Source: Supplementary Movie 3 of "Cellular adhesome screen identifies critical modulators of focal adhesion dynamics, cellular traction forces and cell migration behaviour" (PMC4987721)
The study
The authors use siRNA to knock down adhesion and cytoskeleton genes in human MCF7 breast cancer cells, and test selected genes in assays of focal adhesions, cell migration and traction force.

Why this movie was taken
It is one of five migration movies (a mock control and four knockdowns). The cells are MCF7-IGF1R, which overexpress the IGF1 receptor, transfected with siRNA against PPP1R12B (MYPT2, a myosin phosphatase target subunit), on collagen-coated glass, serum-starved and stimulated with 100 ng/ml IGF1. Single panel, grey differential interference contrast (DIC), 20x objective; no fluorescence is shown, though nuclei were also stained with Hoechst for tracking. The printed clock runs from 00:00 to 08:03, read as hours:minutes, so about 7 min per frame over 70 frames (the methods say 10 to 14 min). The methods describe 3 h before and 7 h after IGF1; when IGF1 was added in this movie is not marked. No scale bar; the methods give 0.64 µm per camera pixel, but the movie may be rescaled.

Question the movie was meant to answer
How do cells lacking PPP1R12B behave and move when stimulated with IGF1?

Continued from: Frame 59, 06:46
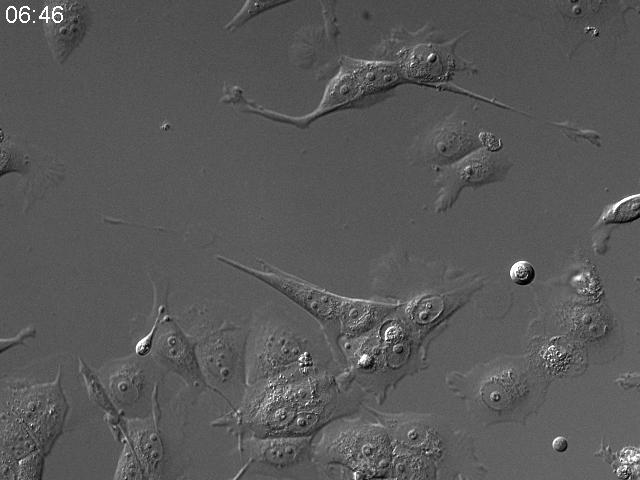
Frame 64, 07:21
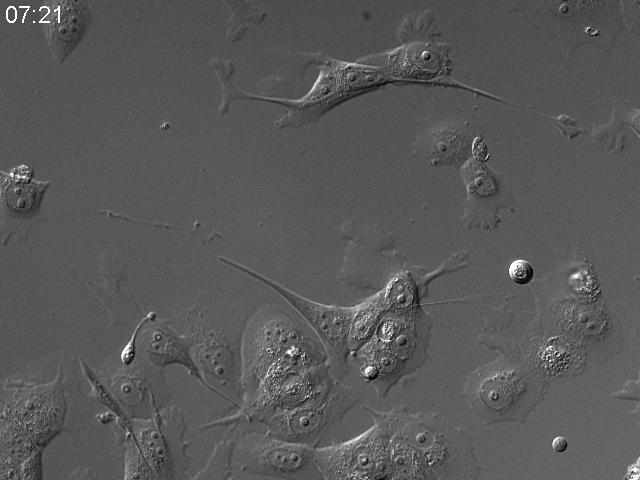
Contraction draws the vacuolated group into a compact cluster, although its upper-right cell pushes outward first. That cell lengthens an arm until 07:14; by 07:21 its body has rounded against its neighbours, with a slim forked process and a thin fibre left behind. This fits front adhesions yielding to myosin tension while cell-cell contacts hold. On the other side, the long cell's tip stays anchored, so the cluster still pulls against it.

In the upper network, a process from above reaches the pair by 06:53 but is off it by 07:07, possibly contact repulsion. The pair's bent arm straightens by 07:00; its body then slides that way as lamella spreads from the old corner, so traction and protrusion now cooperate. The opposite fan regrows and moves inward, so that process had not been lost.

The neighbouring pair's lower cell rotates, narrowing their junction and advancing a lamella away. Within the island, upper cells repack while a taut concave edge opens below them. The disc bodies stay put.

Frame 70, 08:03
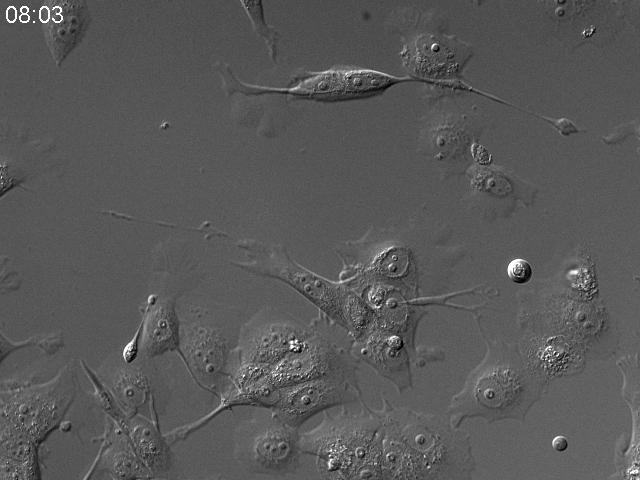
Opposing pulls now switch several cells' polarity. The long cell sprouts side lamellae along its anchored arm from 07:35, and its body moves back toward the tip, now broadened by lamella. The tail has become a front again, probably through renewed Rac activity near retained adhesions. The vacuolated cluster elongates and loses its upper fork, while its thin fibre is replaced by a thicker, branched arm. In the island, a cell at the edge becomes sharply outlined by 07:42 and draws out a taut arm as its neighbours repack.

The upper pair withdraws its corner lamella and narrows into a spindle between two processes, so the broad boundary with the top cell was temporary. A process from above reaches the pair's tip by 07:35, then withdraws by 07:42, fitting contact repulsion. The lowest disc keeps its angular outline and, over the whole movie, has crept about one nuclear diameter sideways, so it is slow rather than immobile.

PPP1R12B-siRNA cells therefore still protrude, contract, release and repolarise, but often with little net progress. Mock-control cells do the same in the companion movie, so these behaviours are not specific to the knockdown; any difference in speed or persistence needs tracking.

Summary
These MCF7 cells move when Rac-driven lamellae and myosin-driven retraction are coordinated through integrin grip on collagen. Over eight hours the motile cells kept losing that coordination. An initially spread population (00:00) became a network of taut, elongated cells (01:52) as fronts pulled against anchored tails and neighbours. Tethers then parted, bodies recoiled and new fronts appeared within minutes. The upper-left cell slipped back toward its tail by 01:52. The cell below the island blebbed at 02:48, regained polarity by 03:09 and settled onto the island by 03:30. The upper network lost its top cell by 04:33, rejoined by 06:18 and ended as a spindle held between two processes (08:03). The "long cell", really two cells in line, built a fan (04:54), turned that front into a tail (by 06:46), then advanced again (from 07:35). Island cells repacked but mostly stayed together, and the discs crept by about one nuclear diameter at most. Shape change was greatest between about 02:30 and 05:00 and declined toward the end. Contractility, adhesion turnover and unstable polarity probably explain the limited net progress.

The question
The movie answers this partly. After PPP1R12B siRNA many cells remain motile: they protrude, pull strongly, release adhesions and repolarise (01:52, 02:48–03:09, 04:54, 06:46–08:03), so rear release is not blocked. The mock-control movie starts equally flat and shows the same elongation, taut tethers and tail retraction within the first two hours, in fact more strongly. The area of thick, steep-edged cell rises over threefold there and stays high. Here it rises about 1.5-fold by 02:27 and returns to its starting level by 08:03. Long tails and recoil are therefore no evidence of raised myosin activity from the knockdown. If anything this field is less contracted, but that is one field each at different cell density, so it is not a demonstrated effect. The shared early change fits IGF1 acting near the start, though its addition is unmarked. MYPT2 is best known from striated muscle, while MYPT1 is ubiquitous (PMC10851227), so compensation is plausible. Knockdown is not shown. Tracked speed and persistence before and after IGF1, against the mock, would be needed.

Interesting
First, the long cell's lamella became a nucleus-free sheet that slid to its front (04:05–05:29), shortened to an oval, flattened against the flank and disappeared into the cell's outline by 06:46. A mock-control cell leaves a very similar sheet on a thin tail, which slides back to its network within the first hour, so this needs no PPP1R12B loss. The sheet is probably a stranded front drawn home on a thin strand, but it could be a crawling fragment. I am confident it lacked a nucleus, but unsure it was ever detached. Membrane and actin labels, with laser cutting of the strand, would test this.

Second, a granular body stayed in a crescent-sided vacuole against one nucleus in the cluster beside the island, from 00:00 to the late frames. It looks like a cell-in-cell structure. Entosis is driven by Rho/ROCK and actomyosin contractility in the inner cell, and in MCF7 is described after loss of matrix attachment (PMC12524069). Phosphatase loss might favour it. I am fairly confident that something is engulfed, but not that it is entosis, because no entry was seen. Confocal membrane and LAMP1 imaging, with counts against the control and a ROCK inhibitor, would test it.

Third, the discs barely moved for hours while nearby cells were restless. The lowest was angular from about 03:00 and crept slowly, so it could grip and protrude. The contrast is clear, but its cause is not: knockdown, receptor level or cell state may differ. Single-cell tracking followed by staining for PPP1R12B, IGF1R and phospho-myosin would distinguish these.

